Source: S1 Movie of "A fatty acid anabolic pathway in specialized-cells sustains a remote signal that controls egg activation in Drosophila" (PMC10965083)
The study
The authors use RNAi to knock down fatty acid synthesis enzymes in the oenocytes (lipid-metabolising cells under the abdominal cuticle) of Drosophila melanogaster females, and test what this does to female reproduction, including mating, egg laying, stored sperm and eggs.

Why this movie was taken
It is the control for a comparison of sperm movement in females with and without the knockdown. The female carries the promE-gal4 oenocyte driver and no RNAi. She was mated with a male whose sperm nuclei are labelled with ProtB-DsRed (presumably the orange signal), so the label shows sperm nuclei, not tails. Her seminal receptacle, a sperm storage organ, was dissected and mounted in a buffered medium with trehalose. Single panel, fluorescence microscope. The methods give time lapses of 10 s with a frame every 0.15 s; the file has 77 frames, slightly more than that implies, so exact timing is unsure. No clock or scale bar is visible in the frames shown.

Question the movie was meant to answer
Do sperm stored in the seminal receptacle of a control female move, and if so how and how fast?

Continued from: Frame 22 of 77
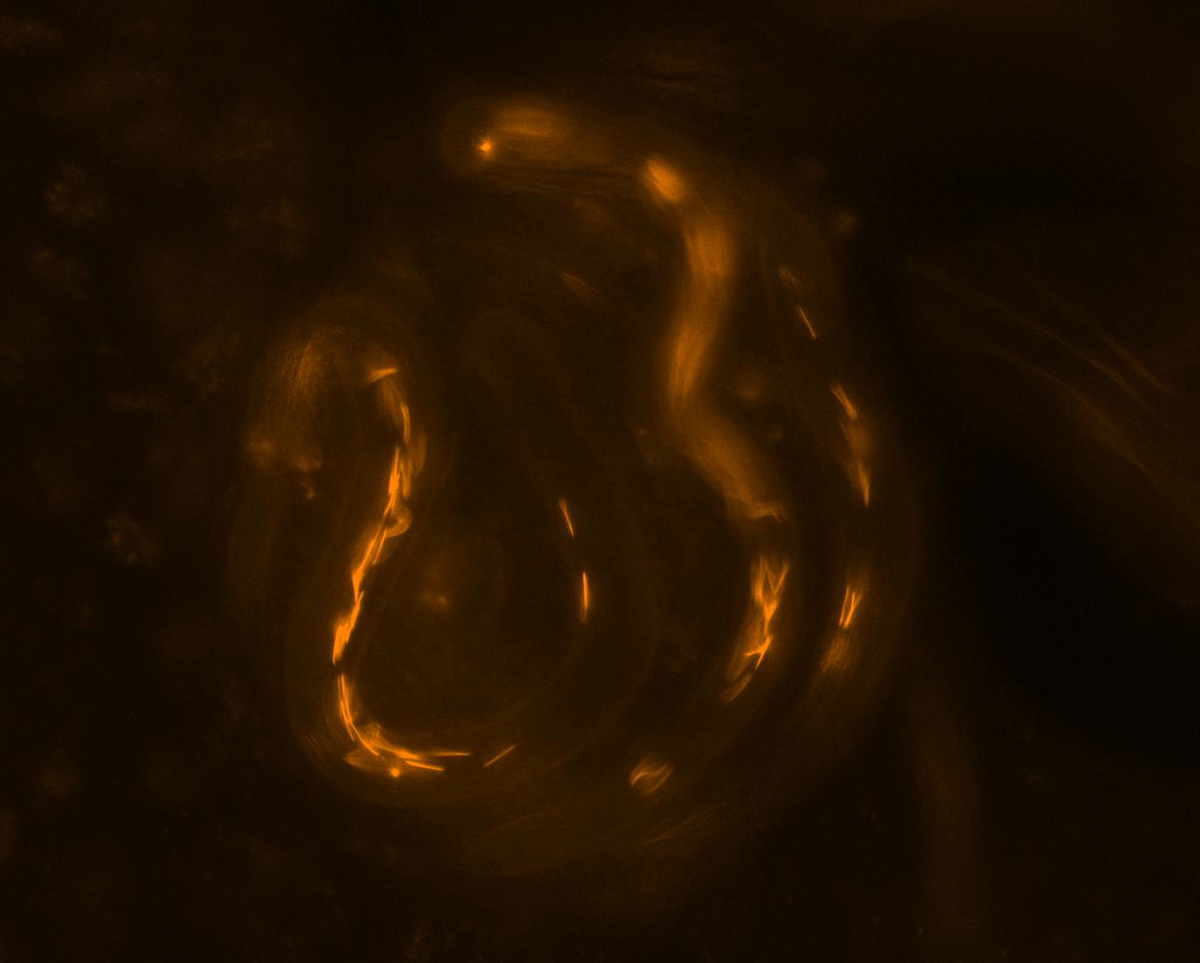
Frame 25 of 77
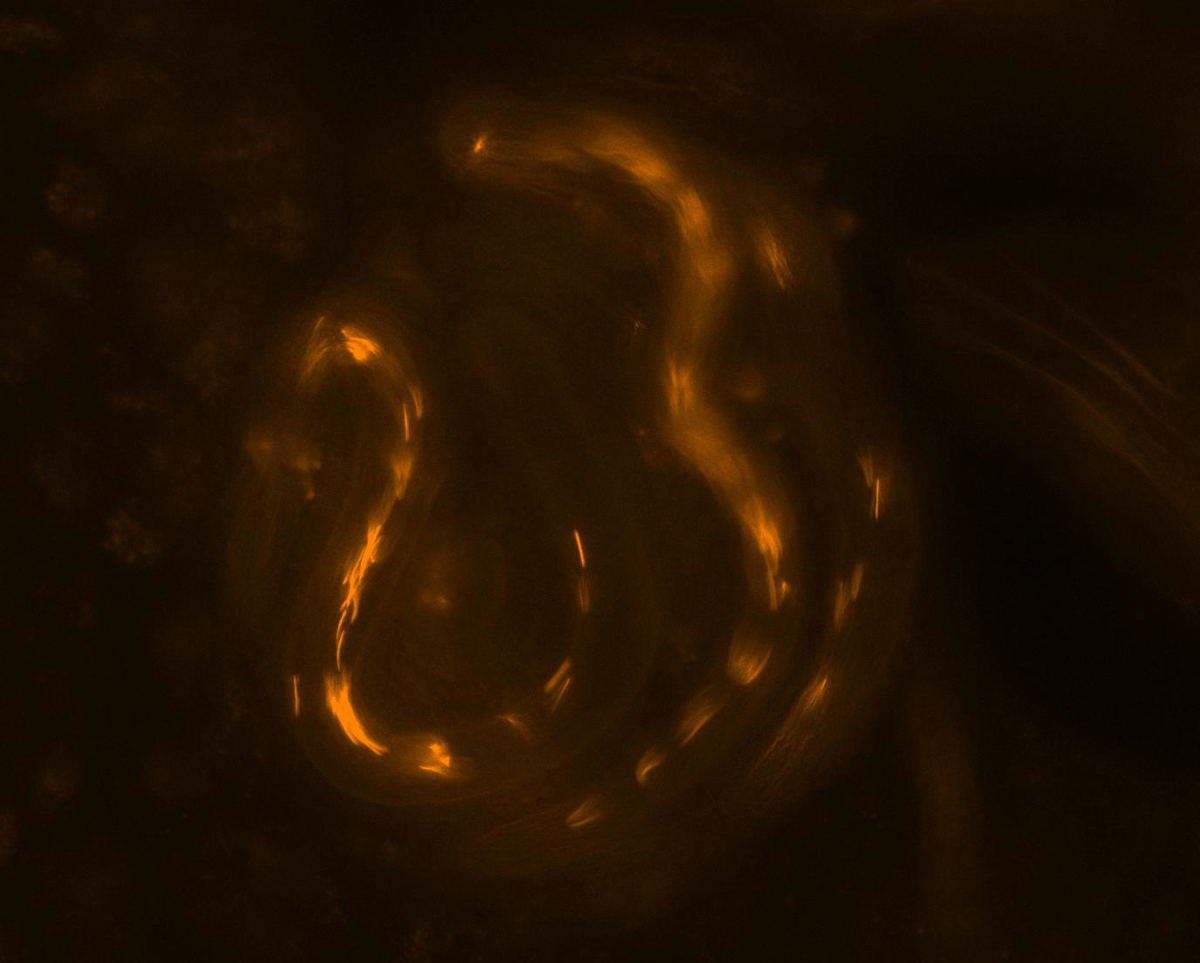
Two sperm have again met and passed in the right arm of the inner loop, which means each is propelled independently; bulk flow or one wall squeeze could not carry neighbours opposite ways. The heads lie side by side one frame after the last note and then separate. One continues downward at about one and a half head lengths per frame, the other upward at under half a head length. Rebounding is less likely because each direction keeps roughly its earlier speed. Another head climbs from the base.

The middle loop's hairpin cluster breaks up in both directions. Its dense part draws back up the loop by more than a head length, while smaller groups go on toward the lower bend, so the hairpin was probably a place where some sperm turn and others pass. At the lower bend, one hooked head stays put while another moves ahead, probably because their flagella pull unequally.

The curl at the left-arm kink stays for two more frames, then is no longer distinct, so that sperm may have straightened or lost focus. Fresh heads round the upper bend, refilling the stretch behind it.

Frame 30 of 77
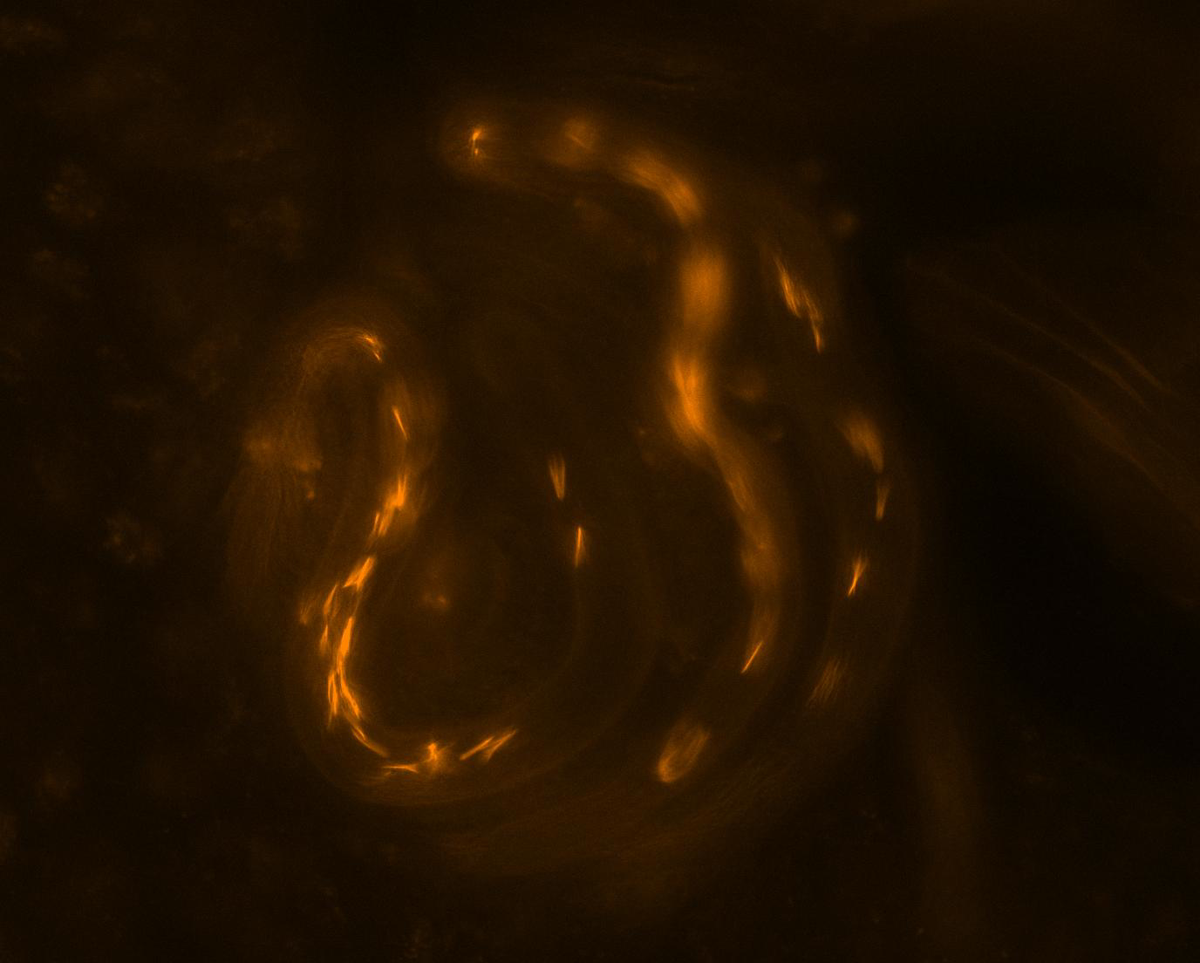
A dense bundle of sperm is swimming back up the middle loop, the clearest reversal so far. The mass that had broken away from the hairpin cluster travels about four head lengths away from the lower bend in five frames, at roughly three-quarters of a head length per frame, as fast as the trains had come down. Other heads still pass it toward the lower bend, so a wall squeeze or bulk backflow is a poor explanation. The bundle is probably made of sperm that turned at the hairpin, though individual heads inside it cannot be followed through the turn. At the lower bend, a small group swims on and fades, while a hooked head drifts slowly back and followers bunch into a new curved cluster.

In the inner loop's right arm, the close pair splits: one head drops to the base within about two frames, while the other climbs steadily at roughly three-quarters of a head length per frame. Left-arm sperm now appear to round the base, with a pair of heads pointing into the right arm, so some upward traffic is probably supplied this way. Outer-loop bundles still run one way, at about a head length per frame.

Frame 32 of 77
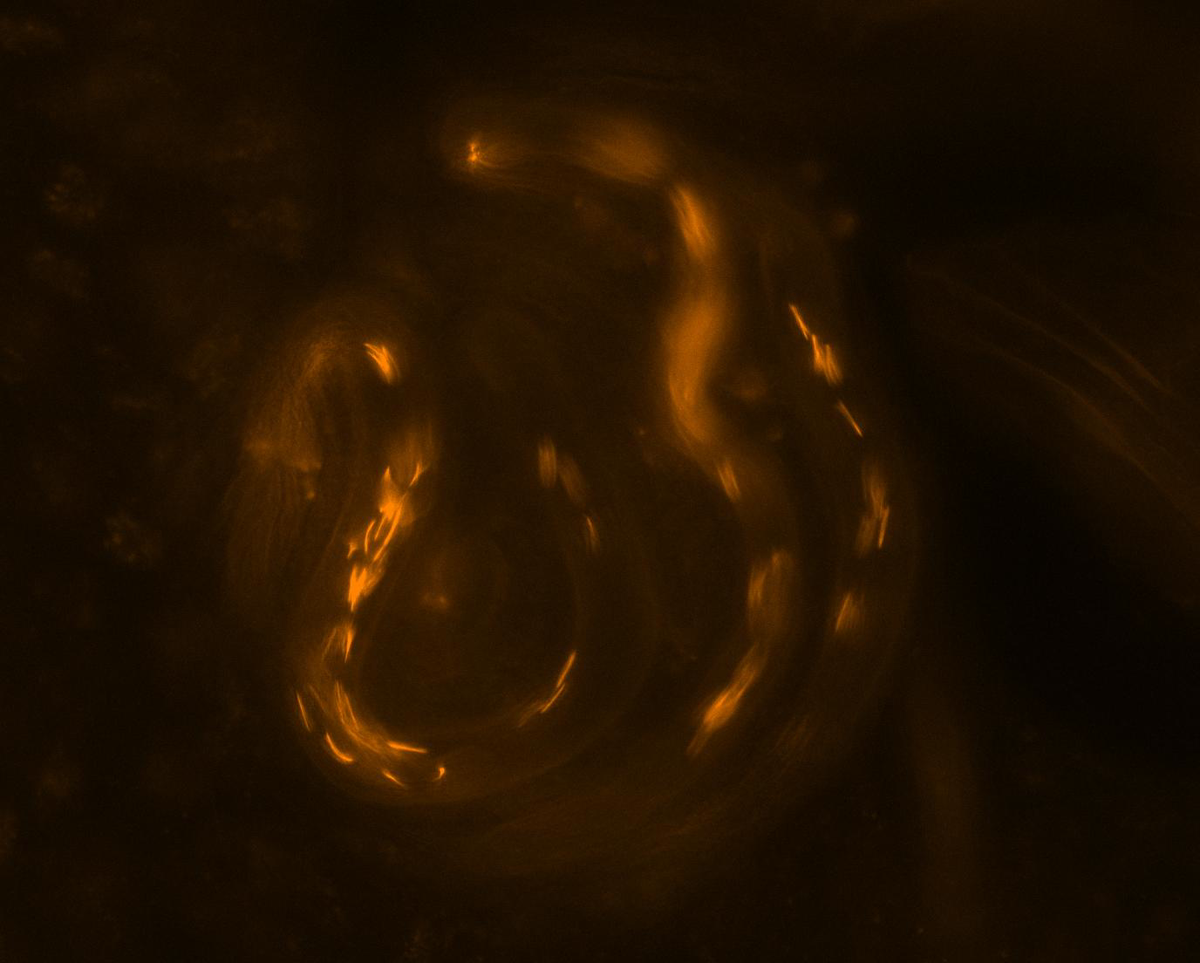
Sperm from the left arm of the inner loop are now supplying the upward traffic in the right arm. The pair that had rounded the base climbs at about one to one and a half head lengths per frame, first side by side and then staggered, so the two swim at unequal speeds. Higher up, the slow head barely moves, while the climber below it appears to overlap another head and two separate ones follow. That is probably another crossing, but one head is dim and a reversal cannot be excluded.

Behind the pair, crossed heads fan out at the base and then mostly realign with the lumen, so such knots are brief. Fresh heads refill the upper bend.

In the middle loop, the reversed bundle keeps swimming away from the lower bend, and the curved cluster near that bend also begins to draw back, while straight heads arrive from above and run past it. Folding there therefore again goes with turning back. In the outer loop, a leading head pulls away from its bundle, so trains are probably loose groups rather than firmly bound units.

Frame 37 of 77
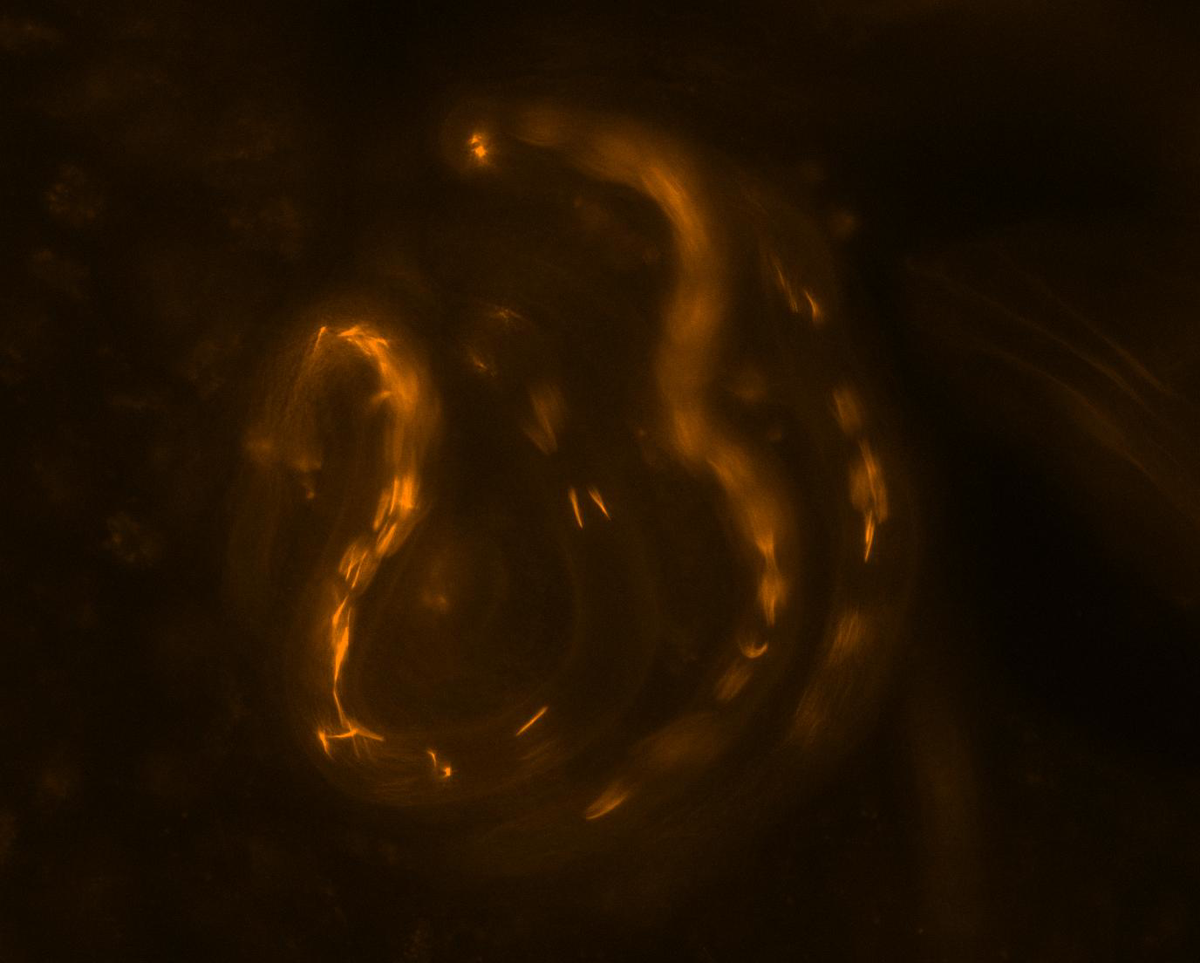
Sperm in the right arm of the inner loop are now overtaking one another, so even those travelling the same way propel themselves independently. The two climbers cover roughly 1 to 1.3 head lengths per frame, while the slow head above them creeps at less than a quarter of one. The first climber draws level and moves ahead, then the second comes alongside. Flow strong enough to carry the climbers should have swept the slow head along too, so its flagellum is probably beating weakly or caught against tissue or other tails. Heads farther up leave toward the top of that arm at similar high speed.

Supply from the left arm seems to dwindle: heads fill it almost continuously from the upper bend, but some lie crosswise at its foot and few occupy the base beyond.

In the middle loop, traffic divides again. A group of straighter heads rounds the lower bend, while the bright mass beside it falls back and the earlier returning bundle nears the top of the loop. Behind the onward group a new hairpin head forms and holds its place.

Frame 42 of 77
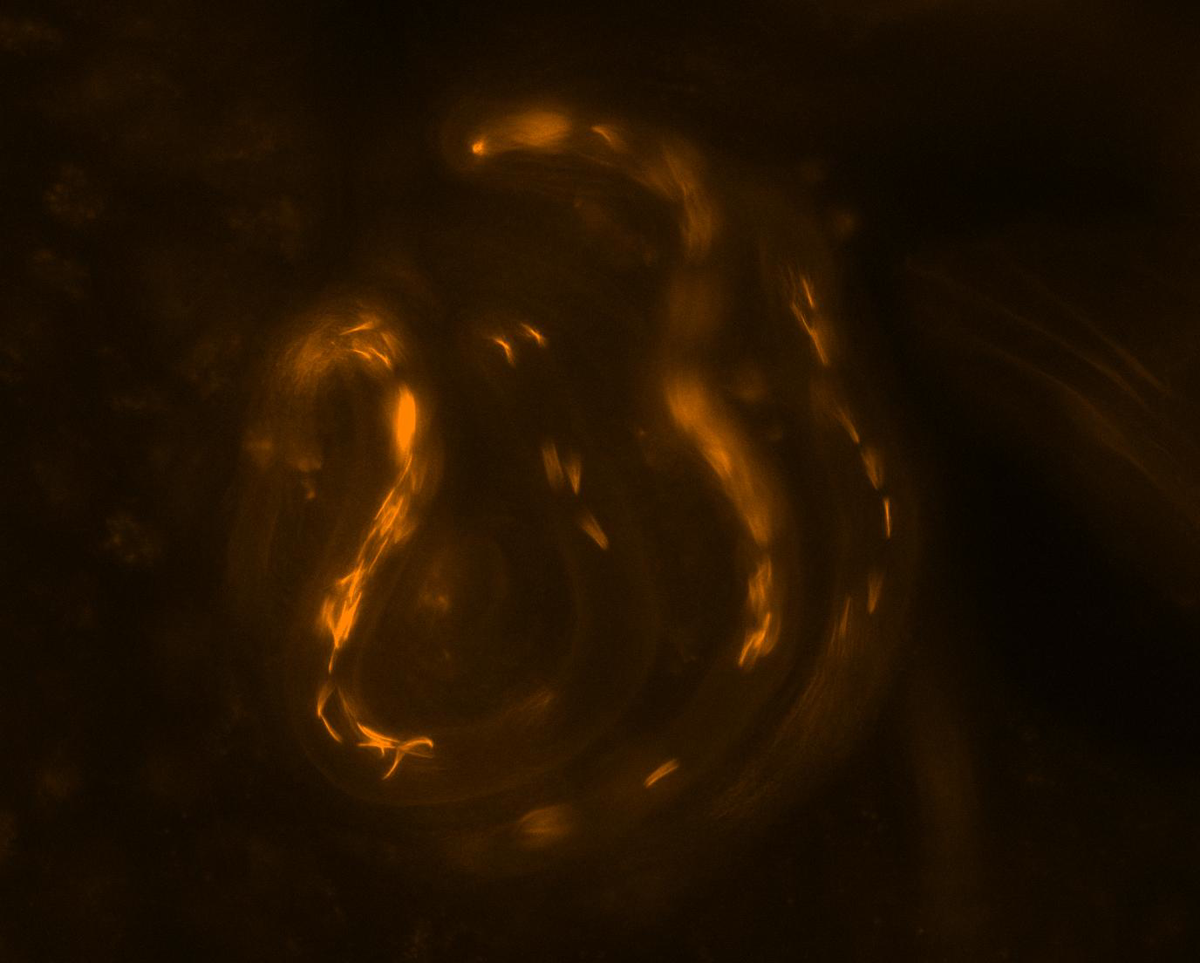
Sperm that fold in the receptacle can straighten and swim on, so a hairpin is not proof of reversal. In the middle loop, the hairpin near the lower bend vanishes. A lone straight head, probably the same sperm, then travels on at about one head length per frame, while a denser group closes in behind it. Farther up the loop, the returning bundle carries on to its far end and a gap opens below it, so the once continuous mass is being thinned by sperm leaving in both directions.

At the base of the inner loop, a partial hold-up looks more real. A crossed group rounds in from the left arm, but its front then stays put for about three frames, ending with a curled head. Just above it, heads in the left arm drift back up at about half a head length per frame, so some sperm are probably turning round rather than queuing. Only one sharp head leaves to climb, at roughly 1.3 to 1.7 head lengths per frame. It reaches the slow head, which still creeps, and a blurred third head makes the outcome unclear. Heads ahead of them bend near the top of the arm. Outer-loop groups thin into near single file.

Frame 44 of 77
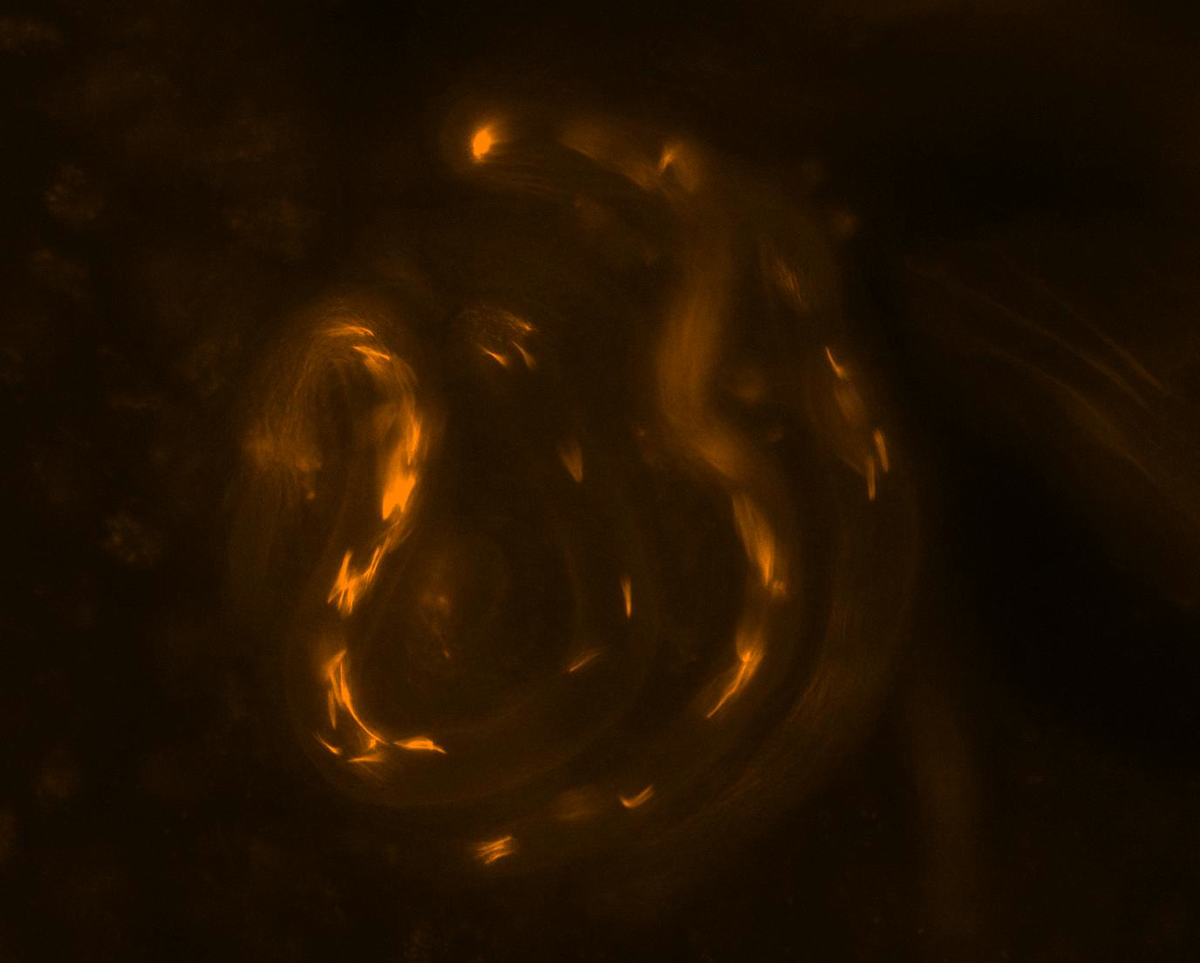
The stalled sperm in the right arm of the inner loop is not carried by the traffic around it. It stays in place for all three frames while one head moves up past it and fades, and another descends at about one head length per frame. This explains the earlier close trio as a probable overtaking plus an oncoming sperm, although swapped identities are possible. A further head climbs from the base toward the descending one, somewhat more slowly.

At the foot of the left arm, the curled head straightens almost on the spot, yet the front has barely advanced. Upstream, a dense bundle keeps coming down at nearly a head length per frame, while heads below the kink drift up toward it, so the two streams are about to meet.

In the middle loop, the following group advances about three-quarters of a head length per frame. The lone head ahead of it moves on once, then stops and hooks. At the loop's far end, the returned bundle runs into the point where the tube leaves the focal plane, and that point flares as heads are seen nearly end-on.

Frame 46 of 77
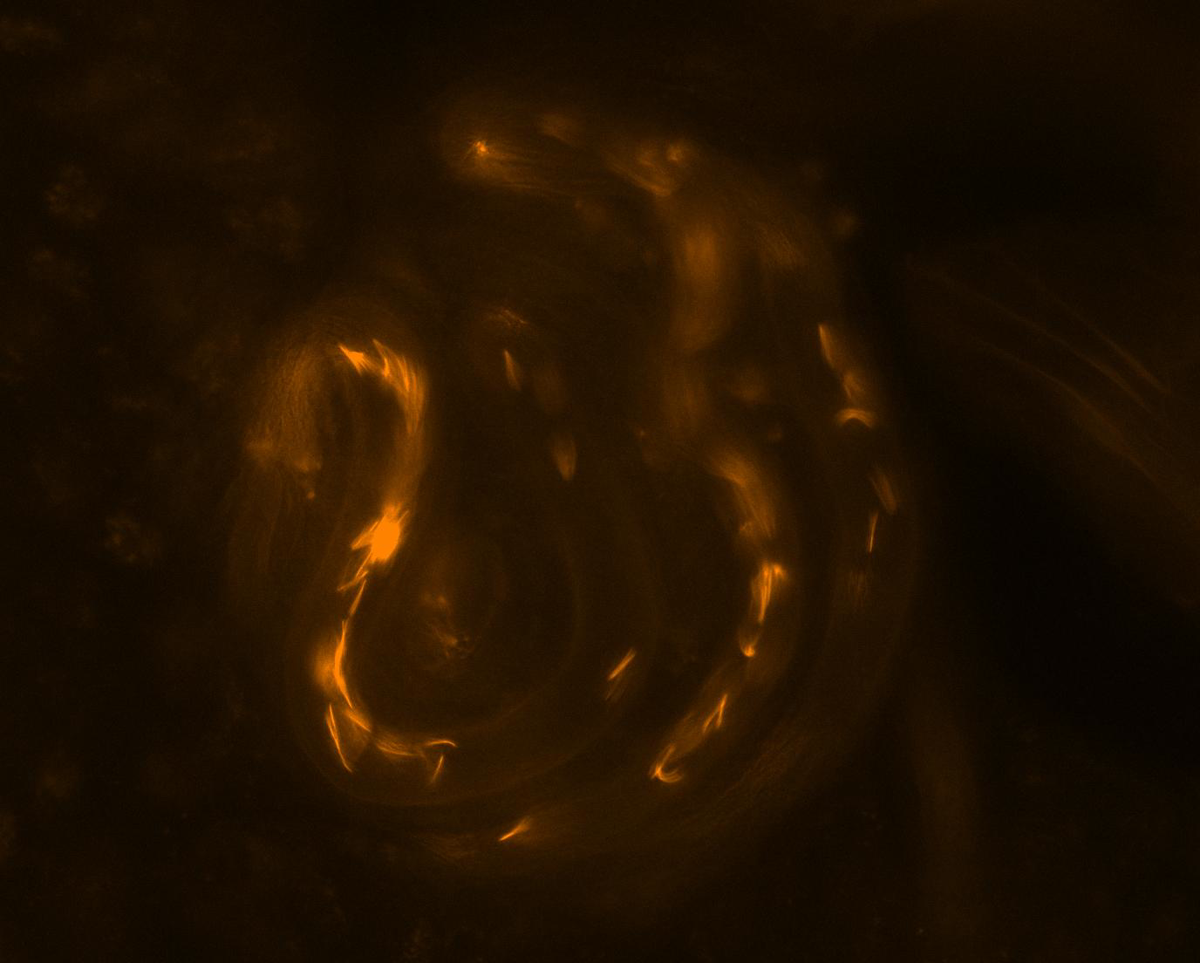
A folded sperm in the middle loop has now moved backward, a single-cell counterpart to the returning bundle. The hooked head retreats by about a head length over two frames, towards the oncoming group, and stays hooked. A fresh hook formed by the group's leading head could look the same in the last frame, so a full turn is still unproven.

The hold-up in the left arm of the inner loop persists. Its front creeps forward by about half a head length over two frames and folds again. Behind it, the descending bundle packs into a dense knot at the kink, where it meets heads drifting back up, so opposing traffic as well as slow sperm ahead probably makes the jam.

In the right arm, the climbing and descending heads come together and then appear side by side still moving down, so this encounter may not be a crossing; the climber may instead have turned or left focus. The stalled head stays put. One outer-loop head curls crosswise while the sperm ahead of it advances about half a head length per frame.

